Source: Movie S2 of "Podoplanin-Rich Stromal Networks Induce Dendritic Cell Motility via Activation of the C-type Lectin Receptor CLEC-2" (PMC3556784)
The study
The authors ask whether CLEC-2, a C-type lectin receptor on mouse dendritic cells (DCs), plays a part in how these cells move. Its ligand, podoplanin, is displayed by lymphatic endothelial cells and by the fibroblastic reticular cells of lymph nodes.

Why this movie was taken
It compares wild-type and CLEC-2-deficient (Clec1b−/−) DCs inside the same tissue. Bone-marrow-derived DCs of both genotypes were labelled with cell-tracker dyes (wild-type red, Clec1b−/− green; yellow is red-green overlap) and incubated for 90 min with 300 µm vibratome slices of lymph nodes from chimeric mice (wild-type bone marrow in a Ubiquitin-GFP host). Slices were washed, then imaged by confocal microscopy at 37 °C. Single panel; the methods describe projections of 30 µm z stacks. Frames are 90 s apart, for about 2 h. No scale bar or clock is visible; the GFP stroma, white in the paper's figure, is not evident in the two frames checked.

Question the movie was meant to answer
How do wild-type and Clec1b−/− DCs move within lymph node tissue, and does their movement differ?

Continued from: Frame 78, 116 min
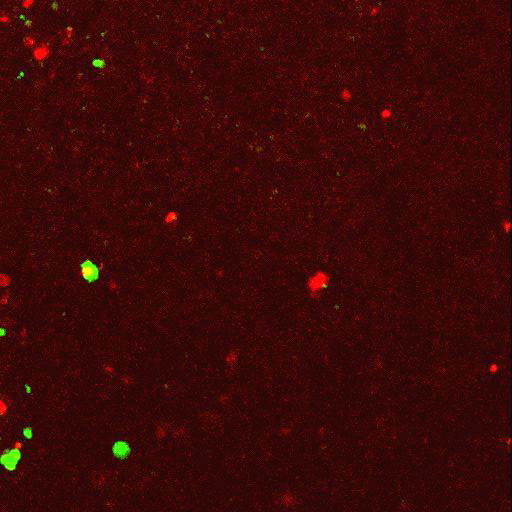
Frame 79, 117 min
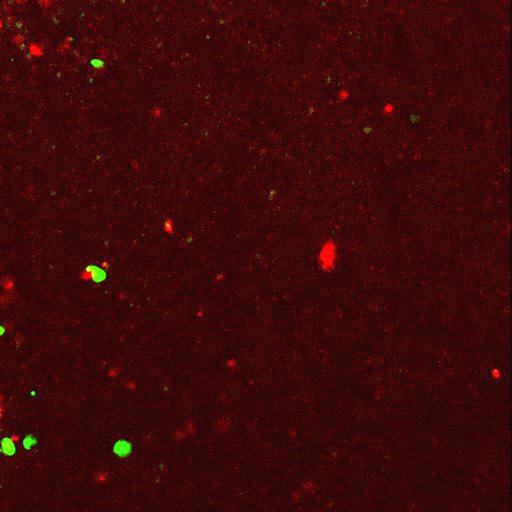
The wild-type carrier keeps its run going but turns. It covers a little over one width in this step, now mostly toward the top of the field instead of straight away from the mixed cluster, and it lengthens along its new path. It leaves the side where its dim lobe lay at 116 min, which supports that lobe being a contracting rear. Its Clec1b−/−-dye speck is no longer visible, so it may have been shed, hidden or lost from focus.

The round Clec1b−/− DC remains stalled, ruling out drift. The large one slides only about a third of its length and curls around its newly uncovered wild-type partner, still without escaping. At the lower left, two Clec1b−/− bodies move in opposite directions, the smaller by a little less than its own width, while the lobed one becomes a compact oval, as contraction would produce.

CLEC-2-deficient DCs therefore still reshape and move. The carrier's longer runs suggest CLEC-2 aids sustained travel, but so few cells cannot prove it.

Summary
Dendritic cells (DCs) crawl through living lymph node slices by cycling between actin-rich protrusion and rear contraction. In platelets, podoplanin makes CLEC-2 signal through Src-family kinases and Syk [PMC4276840]; in DCs on podoplanin-bearing stroma, such signalling could shift this balance toward protrusion. The stroma is not evident here, so that contact is inferred.

Wild-type DCs pause, reshape, burst and turn throughout. The middle cell jumps over two widths at 24–26 min and then backs off. The left DC makes a run of over three widths at 39–44 min. The later "carrier" runs at 56–60 min, loops back more than once, moves well away from the mixed cluster by 94 min, and runs again at 112–117 min.

Clec1b−/− DCs also work mechanically. The large one forks, cups its wild-type partner and compacts, yet ends within its own length of its start. One isolated DC moves at 46–48 min, stalls for about 25 min or more, and restarts by 80 min. Another runs briefly at 92–94 min, then mostly stalls. The implausible jump at 46 min, when the field loses its resemblance to the frame before, prevents continuous tracking across it.

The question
The movie answers this partly. Both genotypes reshape, stall, restart and travel, so CLEC-2 is not required for movement itself. Their movement seems to differ in persistence. From 52 to 94 min the wild-type carrier ends about five of its own widths from its start, and by 117 min nearly four more. Over the same 65 min the large Clec1b−/− body, despite a path over a third as long, ends about half its length from where it was, and from 0 to 117 min it never strays much more than one length. The round Clec1b−/− DC gains about one width from 94 to 117 min. This fits CLEC-2 helping bursts become sustained travel. However, the carrier is a single cell whose track passes through a faint streak at 63 min, many wild-type DCs also barely move, few Clec1b−/− cells are visible, contact confounds the large one, several bodies are cut by the field edge, and some small ones may be fragments. Tracking many cells would be needed.

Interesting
1. Wild-type DCs hold specks of Clec1b−/− dye for minutes, changing sides as they move (21–39 and 102–116 min). They may capture membrane or debris from other DCs. Retention is fairly sure, its origin is not. Test with membrane and cytosolic labels, a death marker and swapped dyes.

2. The large Clec1b−/− DC and wild-type material beside it repeatedly separate and overlap again, from 0 to 117 min. This could be weak adhesion, a shared niche or overlap in depth, and partner identity is uncertain across 46 min. Test with full z-stacks, membrane labels, adhesion blockade and single-genotype slices.

3. Wild-type DCs often run while compact, and the carrier's visible point at 112 min did not set its later direction. A Clec1b−/− DC likewise first moved across the direction of its thin process at 82–84 min. Blebs or thin, dim fronts could drive such runs; I am moderately confident about the shape but not the mechanism. Test with Lifeact imaging at second intervals, with myosin II or Arp2/3 inhibition.

